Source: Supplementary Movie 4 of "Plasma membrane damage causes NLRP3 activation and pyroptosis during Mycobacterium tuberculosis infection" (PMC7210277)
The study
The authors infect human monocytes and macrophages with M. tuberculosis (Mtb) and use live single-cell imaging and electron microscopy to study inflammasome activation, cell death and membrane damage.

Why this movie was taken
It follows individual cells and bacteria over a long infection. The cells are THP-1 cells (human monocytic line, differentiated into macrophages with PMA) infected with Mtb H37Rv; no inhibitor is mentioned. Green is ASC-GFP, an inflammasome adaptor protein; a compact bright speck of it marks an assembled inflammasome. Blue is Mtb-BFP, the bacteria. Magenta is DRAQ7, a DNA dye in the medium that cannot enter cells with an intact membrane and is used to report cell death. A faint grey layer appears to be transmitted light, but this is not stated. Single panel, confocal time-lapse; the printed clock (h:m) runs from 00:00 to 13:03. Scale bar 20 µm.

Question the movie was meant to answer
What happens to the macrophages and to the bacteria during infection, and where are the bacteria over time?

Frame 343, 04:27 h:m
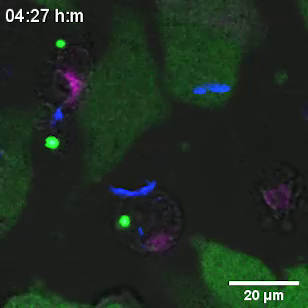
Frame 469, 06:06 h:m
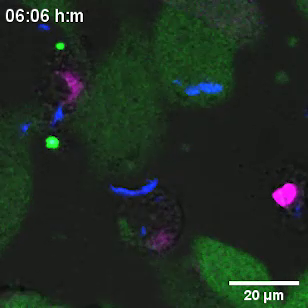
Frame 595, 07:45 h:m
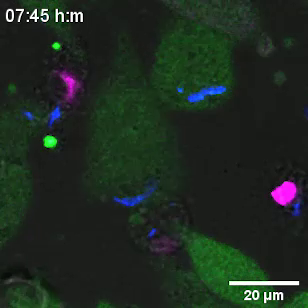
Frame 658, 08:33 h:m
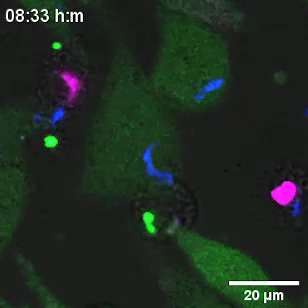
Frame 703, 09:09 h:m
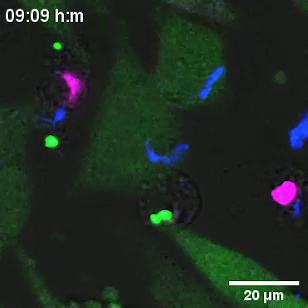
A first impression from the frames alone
The bacterial bar circles the host's edge in one direction, staying tangent to it, while the host survives. Seen: after the branched cluster becomes a straight bar (between 03:42 and 04:04), it lies along the lower margin at 04:27, the lower-right margin at 08:11, upright on the right margin at 09:40-10:01, the upper-right margin at 11:32 and flat on the top margin by 12:16-12:47. Its long axis turns roughly half a turn over about eight hours in the same sense as its position moves. My notes treated these as separate small shifts. Inference: the whole cell body may slowly rotate with a cortically held bacterium, or the cell may repolarise and leave the load at its rear. Either would mean this host holds a large aggregate at its periphery for hours without ASC assembly.

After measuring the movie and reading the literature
Infected macrophage's interior slowly turns, carrying its bacteria
In one living infected macrophage a stiff bundle of tuberculosis bacteria swings half a turn around the cell over about five hours, together with the cell's own interior, so the bundle is probably a passenger of a slowly rotating cell.

What could not be tested comes first: there is no uninfected control, no nuclear or cytoskeletal marker and only one focal plane in this movie, so neither the motor nor any role of infection is known.

One macrophage in the upper part of the field carries a rigid bundle of Mtb about 12 um long and stays free of an ASC speck and of DRAQ7 to the end. The first reader thought the bundle circles the cell. It does. Its axis turns about 180 degrees counter-clockwise and its bearing about the cell centre about 185 degrees, mostly within ten degrees or so of tangency. The motion is uneven: three hours at rest, then about 35 degrees per hour from 7 to 12.5 h, with a pause and small reversal near 10.5-11 h. The final part rests on a bar half out of focus. A fixed speck and a cord at a dead cell stay put, so the stage did not rotate.

Why? The bar is not left at the rear of a migrating cell: the host shifts only 7 um and the bar ends at the front. Nor is a cortical hold shown, since the bar starts 4-5 um below the edge. The better account is that the interior turns and the bar rides along. With the bar masked out, GFP texture near the cell centre shows no rotation in the still phase and +9, +18 and +45 degrees at lags of 12, 31 and 63 minutes in the turning phase, against +7, +16 and +33 for the bar. The correlations are low, the late half alone is weak, the interior seems a little faster than the bar, and a wider-disc version failed. Neighbours sliding past may help to roll the cell.

Similar turning appears in 1 of 5 other movies. In Movie 9, bacteria on different sides of the nucleus and the lobed nucleus advance the same way, though one late window gave no nuclear turn with an automatic centre. Movies 1, 2 and 10 show none and Movie 13 is confounded by death.

The source paper uses this movie for spread between dying cells and does not mention rotation; its Figs 2g and 4c show these cells unremarked. Co-rotation of nucleus and cytoplasm at about 50 degrees per hour is established in single Caco-2 cells (PMC12387757). What remains is a macrophage instance with a bacterial passenger: real, modestly interesting, a new case of a known kind.

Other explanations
1. The bar alone slides round a stationary interior: about 0.07. Against: bar-masked interior texture turns the same way and only in the same phase. For: low correlations, weak late half.
2. Host repolarises and leaves the load at its rear: about 0.03. Against: mean cosine between bar bearing and cell velocity is 0.01, 0.25, -0.29, +0.69 in successive periods, so the bar ends at the front; net shift is only about 7 um.
3. Bar fixed in the laboratory frame, or drift / field rotation: under 0.01. The bar's own axis turns about 180 deg while the speck and dead-cell cord stay put.
4. Neighbours roll the cell: about 0.1 as main cause. The grey cell slides leftward over its top and the lower-left macrophage dies at 11:19. Most turning precedes that death. This would still be rotation of the cell, with an outside cause.
5. Chance persistence of random turning: not excluded (120-min block p=0.25); compatible with the best explanation, and one cell cannot show a handedness bias.

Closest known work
PMC12387757 (opened by passages) is the nearest. Single Caco-2 cells rotate nucleus and cytoplasm together at about 50 deg/h for over 8 h, clockwise seen from above, driven by actomyosin; beads on the dorsal surface turn too. Same: slow co-rotation of a single cell's interior with a passenger, similar speed. Different: uninfected epithelial cells and known motor; here a THP-1 macrophage with an intracellular Mtb bar, counter-clockwise on screen (viewing side unknown), motor unknown.
PMC10642369 (opened by passages): Mtb cords in macrophages and alveolar cells, with nuclear compression; no cord or cell rotation in the passages found.
PMC5319838 (opened by passages): larger Mtb aggregates kill macrophages more often; no rotation match.
PMC5719076 (abstract only): large phagosomes move persistently to the nucleus; radial, not circling.
PMC10942803 (abstract only): cell chirality and organelle position in myoblasts.
Left as new: only the instance, a living macrophage whose turning interior carries an Mtb bar.

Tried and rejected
Propagated-seed segmentation failed and was replaced by hand-seeded watershed. Whole-disc texture correlation was inconclusive; the inner disc worked and survived masking of the bar, though the late half alone is weak. The rear-of-migrating-cell reading was tested and rejected. Literature searches on nuclear rotation, cell spinning by parasites or bacteria, and phagosome rotation found nothing closer than PMC12387757; that absence is weak evidence.

